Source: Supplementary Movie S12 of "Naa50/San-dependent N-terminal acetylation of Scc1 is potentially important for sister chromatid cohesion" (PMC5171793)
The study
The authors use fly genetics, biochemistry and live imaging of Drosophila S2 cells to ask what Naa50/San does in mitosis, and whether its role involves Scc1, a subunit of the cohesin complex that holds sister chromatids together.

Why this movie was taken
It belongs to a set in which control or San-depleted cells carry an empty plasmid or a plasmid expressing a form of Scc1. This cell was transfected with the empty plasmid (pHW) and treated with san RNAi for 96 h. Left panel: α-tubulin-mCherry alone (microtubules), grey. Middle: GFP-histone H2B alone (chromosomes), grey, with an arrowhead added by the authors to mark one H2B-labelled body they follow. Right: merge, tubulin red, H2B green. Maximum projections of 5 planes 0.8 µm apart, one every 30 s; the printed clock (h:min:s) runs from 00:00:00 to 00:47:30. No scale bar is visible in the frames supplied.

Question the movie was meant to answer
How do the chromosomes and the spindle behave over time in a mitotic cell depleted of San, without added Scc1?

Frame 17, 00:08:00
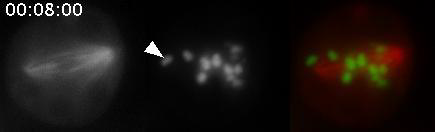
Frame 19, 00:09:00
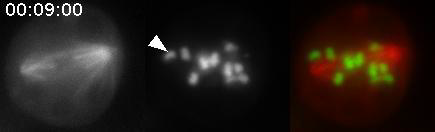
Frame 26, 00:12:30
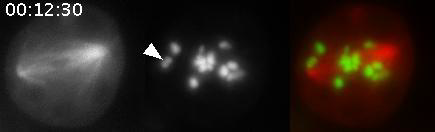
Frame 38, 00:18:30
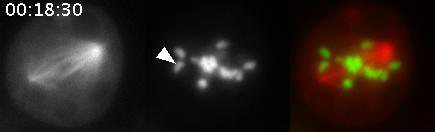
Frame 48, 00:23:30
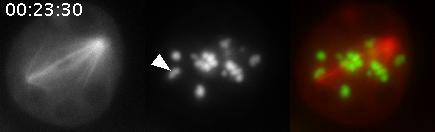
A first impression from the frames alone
A thin side bundle from the first pole runs along the marked chromosome and its neighbour. Frames: at 13:30 and 19:00 a fine microtubule line rises from the first pole at a steep angle to the spindle, and a short line lies close by at 20:00. Overlaying the panels by eye puts it where the marked chromosome and its neighbour lie. The notes describe splayed bundles but do not connect this one to these two chromosomes. Inference: both may be held by one off-axis bundle from this pole, which would explain why they move together, stay beside the pole instead of on the main axis, and do not congress. It would make attachment to one pole visible rather than deduced from position. It does not show whether each is a lone chromatid or a pair. Chance overlap of an astral bundle in the projection remains possible.

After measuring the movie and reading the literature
Brief side fibres near two stray chromosomes
In one dividing fly cell a thin side fibre appears on and off from one spindle pole near two stray chromosomes, but whether it is attached to either cannot be tested in this movie, and the idea that one lasting fibre holds both is not supported.

Lone chromatids that have lost cohesion can bind one pole, let go and bind again. The question was whether a thin side bundle in Movie S12 shows two stray bodies held by one fibre. The deciding tests, a kinetochore marker and single planes, cannot be run on this projection, so attachment stays untested.

The bundle is real. Lines leave the left pole in frames 27-28 and 38-41, as reported, and also in 23-24 and 45-48. Fitted lines stand 6.5-21 SD above random lines.

It is intermittent. A search with a cytoplasm null finds a line in 20 of 35 frames while both bodies sit by the pole, and in 3 of 20 after the marked one leaves; without hits at the search edge, 11 of 35 versus 3 of 20. That leans toward some link with the bodies and against pure chance. It is one departure in one cell, with autocorrelated frames.

A shared fibre is not supported. Tubulin lines up with both bodies in 4 of 35 frames; in 27-28 and 39-40 the line skirts their outer edge. The end is nearer the neighbour in 7 of 8 frames, yet within a body radius of it in only 2 of 8, and near-chromatin endings are expected by chance in about 3.3 of 8, against 7 seen. A time-shift test found no alignment, but it also missed the visible bundle to the lower chromosome, so it decides nothing.

The supporting claims weaken too. The bodies share no more movement than the marked body shares with the pole. They do congress later and separately: the arrowheaded body leaves at 55-57, the other joins the mass at 74-78.

The likeliest reading (inference, about 60%) is ordinary: brief fibres reach single chromatids, mainly the neighbour. Better evidence is in Movie S6, one cell, where off-axis bundles end at CID dots (by eye). S3 looks similar; S2 was unclear; neither control showed it before anaphase, though S11 hardly samples metaphase. Chance overlap of an astral bundle remains at about 26%, a shared fibre at about 10%.

The paper already states capture by microtubules and Aurora B release. PMC6168270 describes the same cycles in Drosophila, and PMC6003134 both end-on and passing bundles in S2 cells. Figures 2, 3 and 7 and Supplementary Figures 2 and 3 do not describe this bundle. What remains new is a description of one intermittent bundle in one cell.

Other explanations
1. Astral bundle overlapping chromatin by chance in the projection: about 26%. For: angle changes while the bodies stay; line outside the body centres in 27-28 and 39-40; displaced from the pole at 41; high geometric chance. Against: fewer lines after the marked body leaves, though this is a single event with slow bleaching and a turning spindle.
2. One off-axis bundle holding both bodies (first reader): about 10%. For: line count falls after the marked body leaves; in 27-28 and 39 the line passes beside both. Against: aligned with both in 4 of 35 frames; not detected in 15 of 35; no excess shared movement; bodies leave separately.
3. Marked body sliding along the neighbour's fibre: about 3%. For: line within 1 px of its centre in 46-47. Against: two frames, no transport seen.
4. Display or compression artefact: under 1%; lines recur in consecutive frames at 6.5-21 SD.

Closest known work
Nearest opened: PMC5171793 (source; passages), which states capture and release of single chromatids in these cells; it does not follow this bundle.
PMC6168270 (passages): isolated Drosophila chromatids undergo cycles of attachment and detachment driven by error correction (citing Oliveira 2010, Mirkovic 2015, not opened). Same behaviour; embryos and acute cohesin cleavage.
PMC6003134 (passages): normal S2 cells have both end-on k-fibres and bundles running past kinetochores. Same cell type; fixed.
PMC3149067 (passages): human chromatids scatter after long metaphase; no such bundle in the passages read.
PMC5832872 and PMC9323100: openings of abstracts only.
Left as new: only the description of one intermittent bundle in one cell; no new principle.

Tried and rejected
Single-plane and kinetochore-marker checks: impossible with supplied projections. Time-shift alignment: negative but without power, as it missed the visible lower bundle. Linked movement: none beyond spindle drift. My earlier wording that the bundle comes and goes without relation to the bodies was too strong: the later count (20 of 35 versus 3 of 20) leans the other way and weakens to 11 of 35 versus 3 of 20 when window-edge hits are removed. Pole finding jitters by a few pixels; row maxima picked the spindle at times, so line fits were used. S6 bundle ends were judged by eye. S16 unopened (limit of five movies).

